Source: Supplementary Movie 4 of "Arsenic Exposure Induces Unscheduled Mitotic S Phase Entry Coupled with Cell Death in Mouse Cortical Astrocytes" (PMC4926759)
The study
The authors culture astrocytes from the cerebral cortex of newborn Fucci transgenic mice, bring them into step by 3 days of serum starvation, return them to 10% serum with 0, 1, 2 or 4 µM sodium arsenite (NaAsO2), and film them to test what arsenite does to the cell cycle and to cell number.

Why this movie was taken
It is the 4 µM NaAsO2 condition, the highest dose, as labelled in the frame; the other movies are taken to be the control and lower doses. Single merged fluorescence panel, pseudocoloured: red is mKO2-hCdt1, a marker of G1; green is mAG-hGeminin, a marker of S, G2 and M; yellow is overlap of the two. Images were taken every 2 h, from 1 to 73 h after exposure began; the clock, read as hours:minutes, shows 11:00 in the first usable frame and 43:00 in the last. No scale bar is visible.

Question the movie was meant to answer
How do the red and green cell cycle signals, and the number of cells showing each, change over time in astrocytes exposed to 4 µM NaAsO2?

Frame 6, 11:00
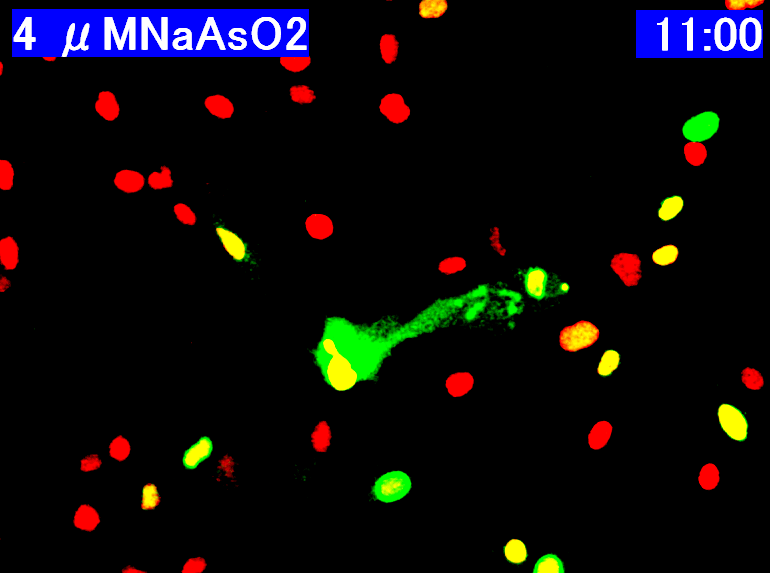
These are cortical astrocytes whose nuclei report cell cycle phase through two licensing proteins destroyed in alternation. In cycling cells generally, SCF-Skp2 removes the Cdt1 probe once S phase begins, while APC/C-Cdh1 removes the geminin probe from late mitosis through G1, so both coexist briefly around G1/S. Serum starvation parks cells in G0/G1, and returned serum should drive them through Cdt1 loss, geminin gain and division. The experiment asks whether 4 µM arsenite, a thiol-reactive oxidative stressor, blocks that progression or kills cells.

Eleven hours in, most nuclei carry Cdt1 alone, but about fifteen carry both probes and one clearly shows geminin alone. This is not the ordinary lag after serum: untreated cells at the same hour show only Cdt1, and these cells were Cdt1-only too until geminin appeared in many nuclei at once around 5 h. Most kept their Cdt1 as geminin rose, which does not fit clean S entry. Impaired degradation could produce it, since arsenite inhibits a proteasomal deubiquitinase in other work (PMC8465394), but nothing here reports that.

One cell is abnormal: geminin-channel signal fills its body and a long process, around a two-lobed, double-positive nucleus. The lobe was there at 1 h, when the nucleus held Cdt1 alone, so it is a nuclear bud and not a division. Stress, leaky nuclear retention or autofluorescence could explain the cytoplasmic signal. The display looks saturated, so overlap need not mean equal probe levels.

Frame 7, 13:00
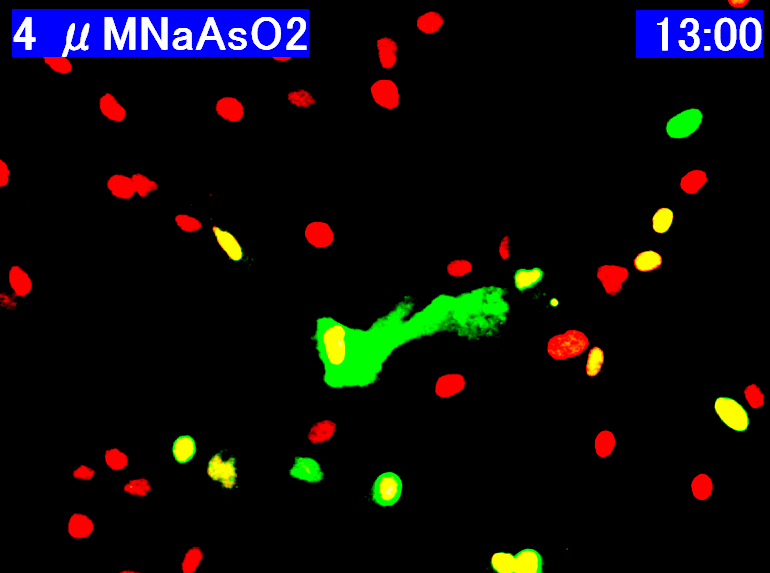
The population is still largely held in G0/G1, and its few changes run in both directions. Most nuclei keep Cdt1 alone, and no division is evident. At least four double-positive cells shift toward Cdt1: the large mottled nucleus right of the abnormal cell and its small neighbour lose geminin signal, while nuclei at the top edge and lower left now look Cdt1-only. That is opposite to S entry, where Cdt1 should fall as geminin rises. Renewed APC/C-Cdh1 degradation or reduced geminin synthesis under arsenite could explain it, though a small drop near the display threshold could look similar.

One geminin-bright cell, the smooth nucleus at lower centre, moves the other way round: it keeps its geminin while Cdt1 spreads through its core, with no division. Rising Cdt1 beside persistent geminin is not expected in S or G2, and suggests that Cdt1 destruction is slackening there.

A faint Cdt1 cell at lower left gains geminin and becomes double-positive. Another ragged cell there appears mainly geminin-positive, but it carried geminin at 5 to 9 h and only dropped out at 11 h, so this is a return, probably of focus or threshold, and not new S entry.

The abnormal cell's process fills with stronger geminin-channel signal, and its double-positive nucleus now looks like one oval. Death is not yet apparent.

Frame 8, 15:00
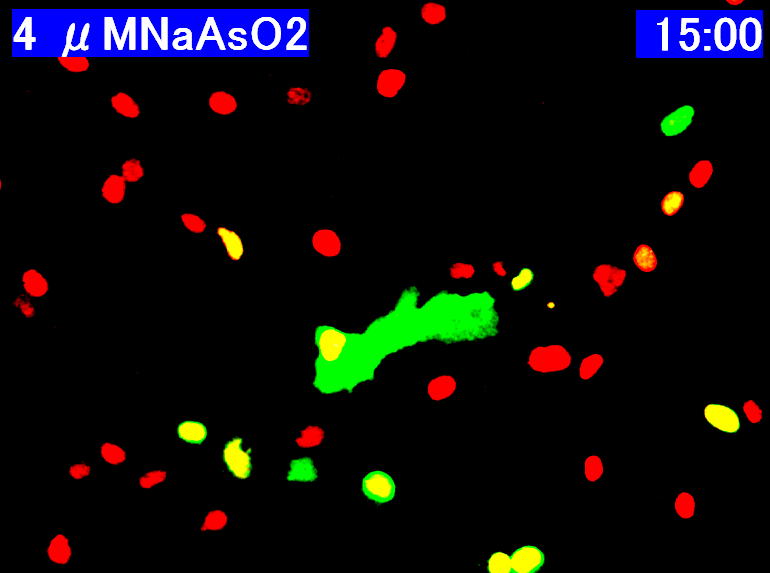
The population still makes no net progress into S phase, and the drift toward Cdt1 alone now looks like a sustained decline in geminin. The pair right of the abnormal cell completes the shift, leaving Cdt1 only, and two nuclei farther up the right side, double-positive two hours ago, now keep only mottled geminin signal over Cdt1. None of these four visibly divides, so mitotic exit does not explain the loss. They may be restoring APC/C-Cdh1 activity or making less geminin; arsenite is known in other cells to stall translation through HRI and eIF2α phosphorylation (PMC5344523). Their repeated, same-direction change makes random flicker less likely, though saturation hides how large the drop is.

The geminin-bright cells move the same way from the other side. The lower-centre nucleus widens its Cdt1 core without losing geminin, and the geminin-only nucleus at upper right shows a first trace of Cdt1, again without dividing.

The response is not uniform: the ragged lower-left cell becomes more solidly double-positive, and the abnormal cell's process fills further with geminin-channel signal as its nucleus becomes more compact. Widespread cell loss is not evident.

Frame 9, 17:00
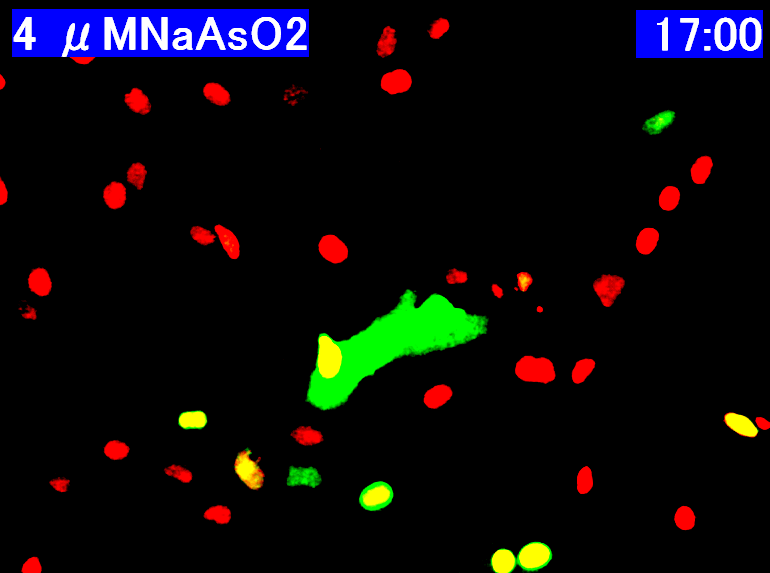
The astrocytes are still losing geminin without dividing, so the population moves further into a Cdt1-only, G1-like state instead of S phase. The two mottled nuclei on the upper right side now show Cdt1 alone, and the elongated nucleus at upper left has lost nearly all its overlap in two hours. The lower-left ragged cell also turns mottled toward Cdt1, so its earlier gain was not lasting S entry.

The geminin-only cell at upper right dims and shrinks while only a trace of Cdt1 shows in it, and several weak Cdt1 nuclei fade without gaining geminin. Renewed APC/C-Cdh1 activity alone would not explain the Cdt1 fading; reduced synthesis, failing cells or slight defocus might contribute.

Near the abnormal cell's tip, a compact double-positive nucleus becomes ragged. The small double-positive dot that has lain apart from it since 11 h turns Cdt1-only at the same time, and a smaller speck lies close beside it. A dot that changes in step with the nucleus could be its micronucleus, or debris from a failing cell. The abnormal cell keeps its signal, and a few smooth double-positive nuclei persist, including the bottom pair, so the decline is not universal.

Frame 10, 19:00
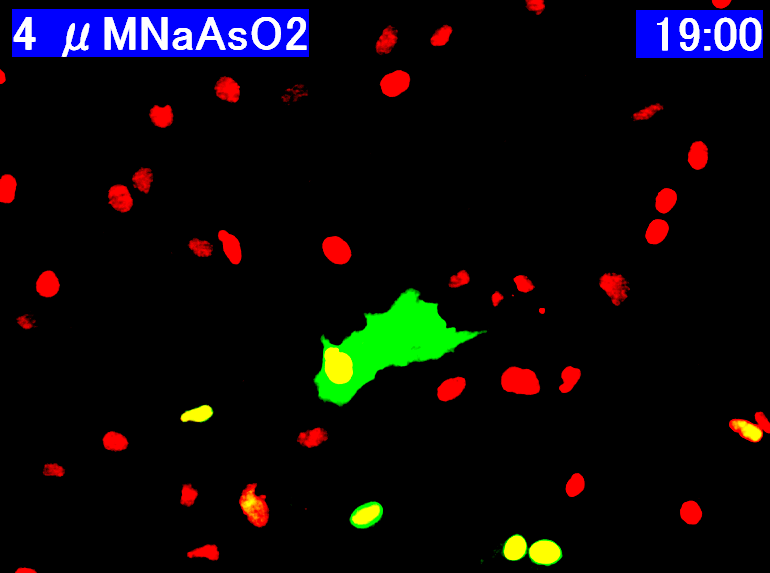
The last cells showing geminin alone now lose it, leaving no geminin-only nucleus and pushing the astrocytes further toward a G1-like state. The upper-right cell, dimming two hours ago, reappears close by as a weak Cdt1-only nucleus with no sister nearby. The trace of Cdt1 it already carried makes it likely to be the same cell. It may have regained APC/C-Cdh1 activity without dividing, as when p53 and p21 let other cells bypass mitosis from G2 (PMC7619399); a rise in Cdt1 means synthesis is not wholly blocked there. A mitosis hidden in the two-hour gap is not excluded.

The lower-left geminin-only cell vanishes with at most specks of Cdt1. It also dropped out at 11 h and came back, so focus or threshold could explain this as well as the probe-poor gap of early G1, death or detachment.

The right-edge double-positive nucleus and the lower-left ragged cell also shift toward Cdt1. The ragged nucleus near the abnormal cell's tip becomes a compact Cdt1-only nucleus, which argues against early death. The abnormal cell narrows its tip and broadens its body, so it is probably still alive; its double-positive nucleus again shows a small lobe. A few double-positive nuclei persist, including the bottom pair.

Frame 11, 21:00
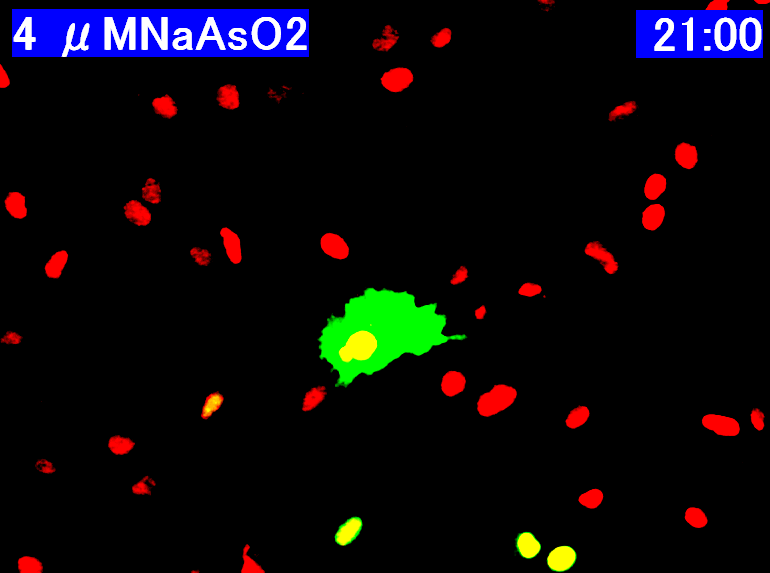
Geminin keeps falling and no astrocyte divides, so the population moves deeper into a Cdt1-only, G1-like arrest. The right-edge nucleus completes its shift to Cdt1 alone, and the smooth double-positive nucleus at left turns mottled as its geminin signal fails. The lower-left ragged cell has probably lost geminin too, if it is now the Cdt1-only nucleus at the bottom edge. Apart from the abnormal cell, only four double-positive nuclei remain, down from six. One of these has a thinner geminin rim, hinting at decline there as well, while the bottom pair holds.

Strong Cdt1 in the converted nuclei fits selective geminin removal, perhaps by APC/C-Cdh1, better than general failure of protein synthesis. Nuclei shift position but are not lost in large numbers, so arrest still outweighs visible death.

The abnormal cell shortens its process and spreads into a broad body with a scalloped edge, while its nucleus moves inward. This remodelling supports a living cell. Its persistent nuclear lobe probably reflects a misshapen nucleus or an attached micronucleus.

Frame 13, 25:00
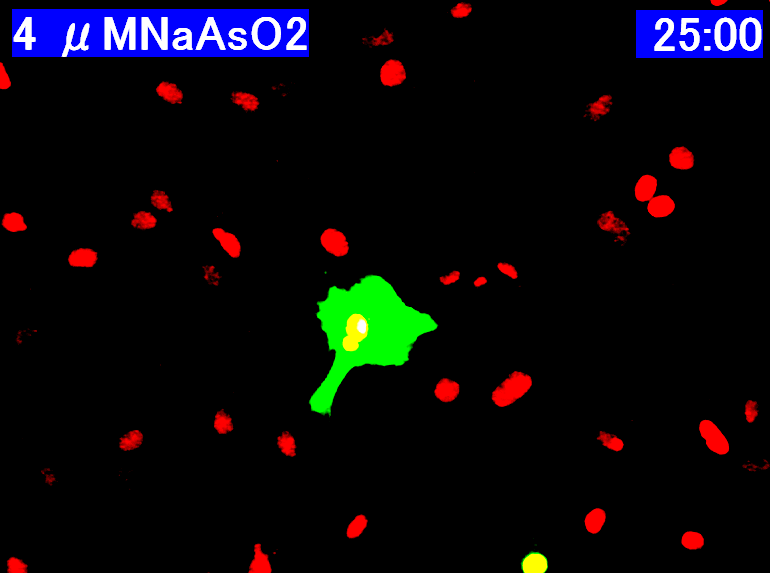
The astrocytes have almost emptied their geminin pool without a visible division, leaving one double-positive nucleus at the bottom edge besides the abnormal cell. The lower-left mottled nucleus and the smooth lower-centre one both turn Cdt1-only within the first two hours. The second drops from strong overlap to none, fast enough to suggest proteolysis, perhaps by APC/C-Cdh1, though saturation hides its true starting level. One of the bottom pair drifts out of the field, so its disappearance is not conversion or death.

Cdt1 now also weakens in several nuclei, which turn speckled or nearly vanish without gaining geminin. That is not S entry, and it tempers my earlier case for purely selective geminin loss; reduced synthesis, failing cells or defocus could contribute.

The abnormal cell draws in its body and extends a new blunt process, so it is still motile. Its lobed nucleus becomes smaller with an intensely bright spot, possibly early condensation, though the spot may be a display effect.

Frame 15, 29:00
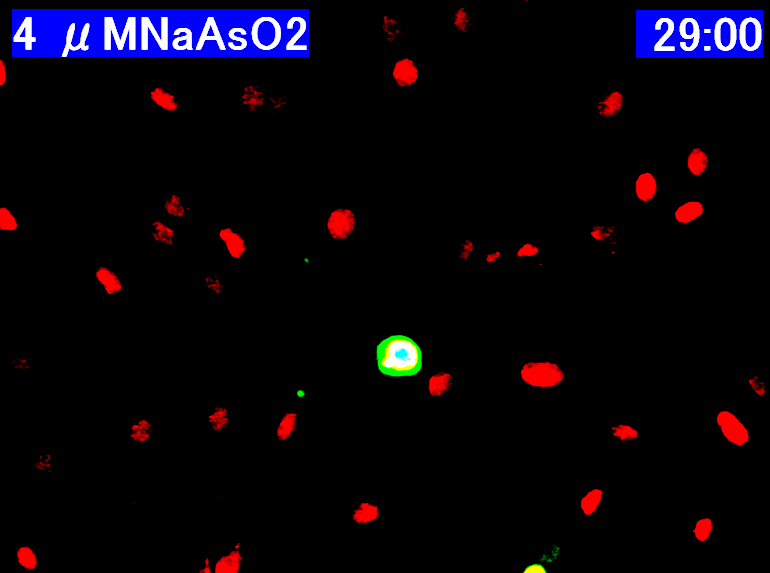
The abnormal cell collapses abruptly, most likely dying, while its neighbours stay in their G1-like state. It is still spread at 27:00, though its process thins and leaves a small geminin-channel bleb at the tip. By 29:00 it has pulled almost everything into a compact ball, cutting its signal area to less than a quarter, with that bleb left behind and a tiny speck, already outside its margin at 25:00, also remaining. Its core exceeds the normal display range, as concentrated probe in a thicker, rounded cell would. The sudden shrinkage and shed bleb strengthen the condensation suspected at 25:00. Mitotic rounding can also leave remnants, but a Cdt1-positive nucleus and hours of cytoplasmic signal before rounding argue against it; no daughters are visible.

Elsewhere, Cdt1 thins in several previously smooth nuclei without geminin gain, but others dim at 27:00 and recover, so part of this is flicker. The bottom-edge double-positive nucleus persists, partly out of view. A faint geminin-channel haze grows beside it; a thinner haze was there at 19:00 and 23:00, so this is probably its own cytoplasm, though a neighbour entering the field is possible.

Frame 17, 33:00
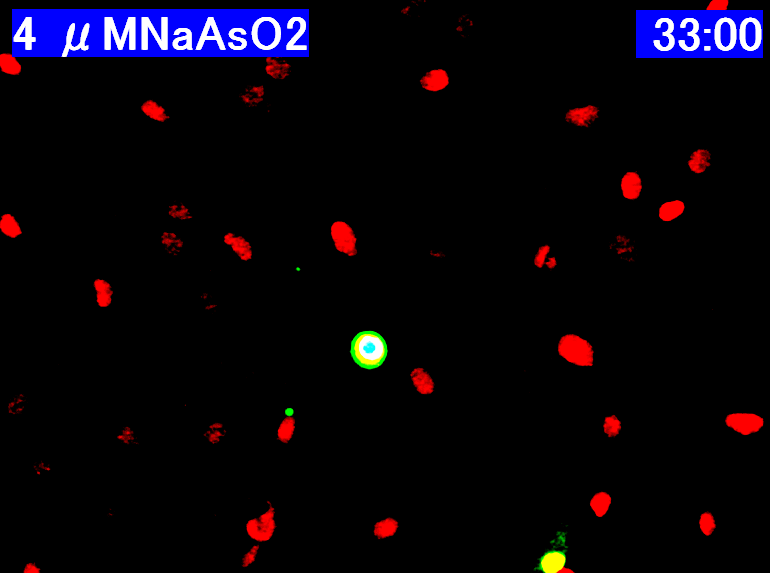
The collapsed cell stays down, rounding into a smaller, smooth sphere whose nuclear lobe is no longer distinguishable, which strengthens the case for death. It stays undivided for four hours, whereas normal mitotic rounding usually ends within an hour or two. Prolonged mitotic arrest, reported for arsenite mainly in cells lacking p53 (PMC1570045), remains possible, but Cdt1 was already strong in its nucleus before it rounded, which argues against it. Its two shed fragments persist.

The other astrocytes remain G1-like: no Cdt1-only nucleus gains geminin and none divides. Several weak nuclei dim further, one right of centre almost to nothing, suggesting lower Cdt1 rather than S entry. The small nucleus that once lay near the dead cell's tip, double-positive until 17:00, develops a knob and then appears in two pieces. It has shown no geminin for about 14 hours, so this is probably lobulation or fragmentation, not mitosis; a small neighbour drops from view at the same time, so one piece could instead be that nucleus.

The double-positive cell at the bottom moves into fuller view with its geminin-channel haze attached, so it may share the dying cell's abnormal cytoplasmic signal. A Cdt1-only nucleus now touches it at the edge of the field.

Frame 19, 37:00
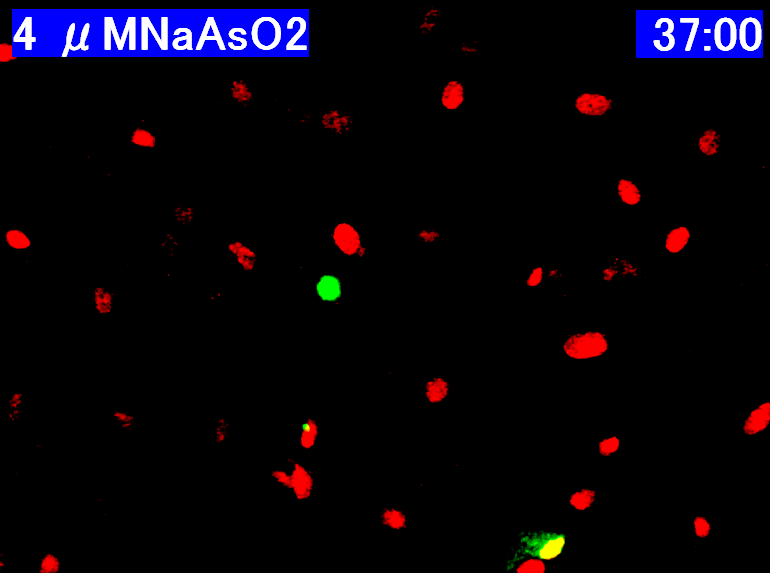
The collapsed cell loses much of its probe within two hours, probably as its membrane fails late in death. At 35:00 it is still an intensely bright, double-positive sphere; by 37:00 its area has more than halved and it is evenly geminin-only. That is not S/G2 entry: its core drops out of saturation as Cdt1 signal vanishes, which fits leakage or protein breakdown. Its concentric brightness zones also suggest that some overlap in the ball was spillover from intense geminin-channel signal. No daughters appear, and its drift while rounded suggests weak attachment.

Its smaller fragment fades away, while the larger comes to overlap a Cdt1-only neighbour. That astrocyte may be engulfing debris, or the fragment may simply lie over it; its nucleus is not gaining geminin.

The bottom double-positive cell shows a broader fan of geminin-channel cytoplasm, strengthening its resemblance to the dying cell before collapse. The small nucleus in two pieces shrinks, its minor piece reduced to a speck. Other astrocytes remain Cdt1-only, without division.

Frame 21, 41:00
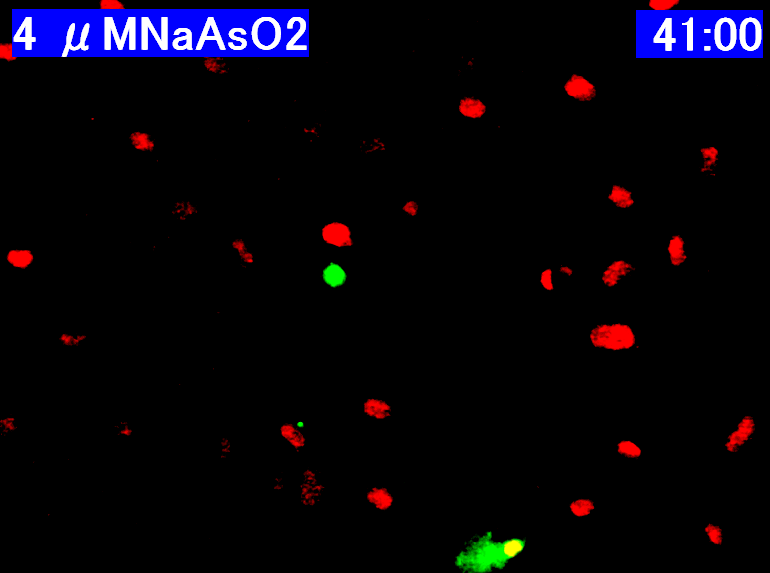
The second abnormal cell, at the bottom edge, now builds up geminin-channel signal through its cytoplasm, following the first cell's course before collapse. Its faint fan becomes a dense, broad body by 41:00, while its double-positive nucleus shrinks and sits at one end. At 39:00 part of that nucleus shows Cdt1 without overlap, so Cdt1 is probably really present there, not just spillover, although a Cdt1-only neighbour lies just beneath. Cytoplasmic geminin beside nuclear Cdt1 does not fit ordinary S entry; leaky nuclear retention or stress autofluorescence is more likely. It is still spread and moving, so probably alive.

The collapsed cell remains an undivided, geminin-only sphere. Its larger fragment now lies just off the neighbour's Cdt1 nucleus but stays within about a nuclear length of it. The probes do not show that cell's cytoplasm, so the fragment could still be inside it or on its surface.

The other astrocytes stay G1-like, with no division. Cdt1 thins in several, notably the frayed lower-left nucleus, but returns in the right-of-centre nucleus that had almost vanished, so fading is not always terminal. The two-piece nucleus persists, its minor piece visible again, which weakens the case for progressive fragmentation.

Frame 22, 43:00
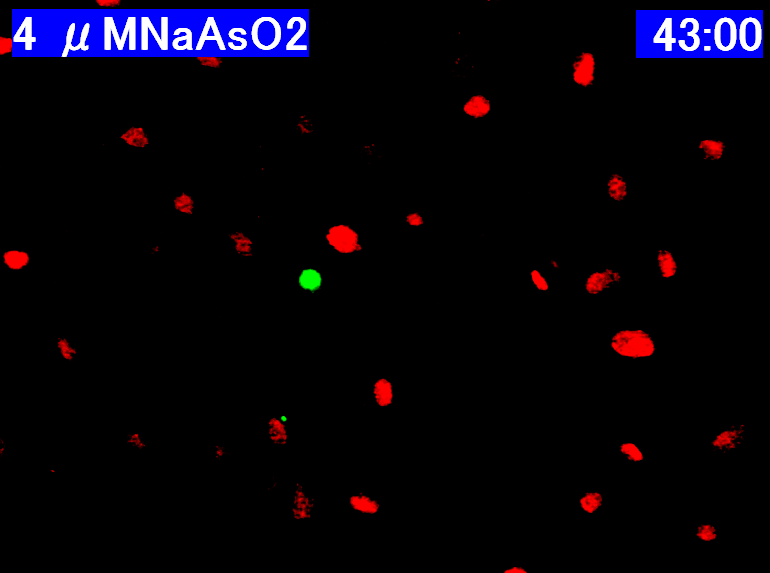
By 43 h, no astrocyte in view shows nuclear geminin: only the collapsed cell and its fragment keep that signal, while roughly 30 nuclei carry Cdt1 alone. With no division seen since 11 h, this fits a G1-like block, possibly maintained by APC/C-Cdh1. A weak serum response is a less likely reason, because the untreated field at the same hour holds about five geminin-only nuclei; with one field per dose, that remains a comparison and not a proof.

The second abnormal cell disappears from view, leaving a sliver of Cdt1 at the bottom edge that is most simply the Cdt1-only nucleus lying there since 33:00. Leaving the field would need a longer step than other nuclei take in these two hours, so detachment or sudden loss of probe is as likely as migration. Its fate is unknown, and it does not count as a second death.

The collapsed cell drifts away from the large Cdt1 nucleus, still undivided and probably poorly attached. Its fragment shifts in step with the neighbouring Cdt1 nucleus, so that cell may carry it, inside or on its surface. Cdt1 thins in some nuclei but strengthens in one at left, so there is no uniform loss.

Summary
Fucci astrocytes report cell cycle phase by alternating destruction: in cycling cells, SCF-Skp2 removes Cdt1 in S phase, and APC/C-Cdh1 removes geminin from late mitosis through G1. Serum should drive starved cells to lose Cdt1, gain geminin and divide. Untreated cells did so: Cdt1 alone at 11 h, geminin-only nuclei from about 23 h, more nuclei by 60 h. At 4 µM arsenite the order broke. Nuclei were Cdt1-only at 1 to 3 h, then many gained geminin from 5 h, mostly while keeping Cdt1. At 11 h about fifteen carried both and one carried geminin alone. From 13 to 25 h geminin was lost and Cdt1 kept, with no division seen; two geminin-bright cells gained Cdt1 as they lost geminin. By 25 h only a bottom-edge cell and one abnormal cell kept geminin signal. The population stayed G1-like to 43 h, with Cdt1 thinning in many nuclei.

The abnormal cell, filled with geminin-channel signal, remodelled until 27 h, collapsed by 29 h, lost visible Cdt1 by 37 h and was almost gone by 47 h, so it probably died. The bottom-edge cell developed similar cytoplasmic signal, then vanished from view by 43 h, fate unknown.

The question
Largely answered for this field. Double-positive nuclei rose from none at 3 h to about fifteen at 7 to 11 h, then fell to none by 43 h; frames 11:00, 17:00 and 25:00 show most of the fall. Cdt1 came to dominate by proportion, but Cdt1-only nuclei did not clearly increase: about 30 at 11 and 43 h. Total visible nuclei fell from about 45 to about 30. The untreated field also dipped over these hours, so drift contributes and this is not a death count; only one death is likely. The fields part later: untreated nuclei reach about 50 by 61 h, while this one falls further, to roughly 25 at 73 h. The block is not permanent, since geminin-only nuclei reappear from 45 to 51 h and a few persist to 73 h without obvious division. Double-positive nuclei were rare in the untreated, 1 and 2 µM fields, which suggests a steep dose effect. One field per dose, two-hour sampling and saturated, possibly separately scaled displays limit this.

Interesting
First, geminin appeared on top of Cdt1 hours before untreated cells entered S, then went away. Impaired degradation followed by recovery could do this: arsenite inhibits the proteasomal deubiquitinase PSMD14, and a stress-induced adaptor relieves it (PMC8465394). The transient is fairly certain, its cause is a guess. Proteasome and APC/C activity assays, EdU and reporter-free controls would test it.

Second, two geminin-bright cells, at upper right and lower centre, became Cdt1-only without visible daughters. They may have left G2 without mitosis, as p53 and p21 allow through APC/C-Cdh1 in other cells (PMC7619399); a hidden mitosis remains possible. The large nucleus right of the abnormal cell is not such a case: it was already large and Cdt1-only at 5 h, before its geminin rose and fell. DNA content and faster imaging would decide.

Third, two cells showed cytoplasmic geminin-channel signal beside Cdt1-positive nuclei, and one collapsed. Its budded nucleus was present at 1 h. Leaky retention, autofluorescence or another cell type could explain this. Confidence is low with two cells. Spectral imaging, caspase and membrane-integrity dyes, and GFAP or Iba1 staining would help.

Fourth, Cdt1 thinned without geminin gain, sometimes reversibly: nuclei with strong, smooth Cdt1 fell from about 80% of Cdt1-only nuclei at 11 h to about 40% at 43 h, but stayed near or above 80% in the untreated field. Reduced synthesis or a change in quiescence depth could do this, as could focus or threshold. Unsaturated z-stacks with a constitutive nuclear marker, plus phospho-eIF2α and p27 staining, would test it.

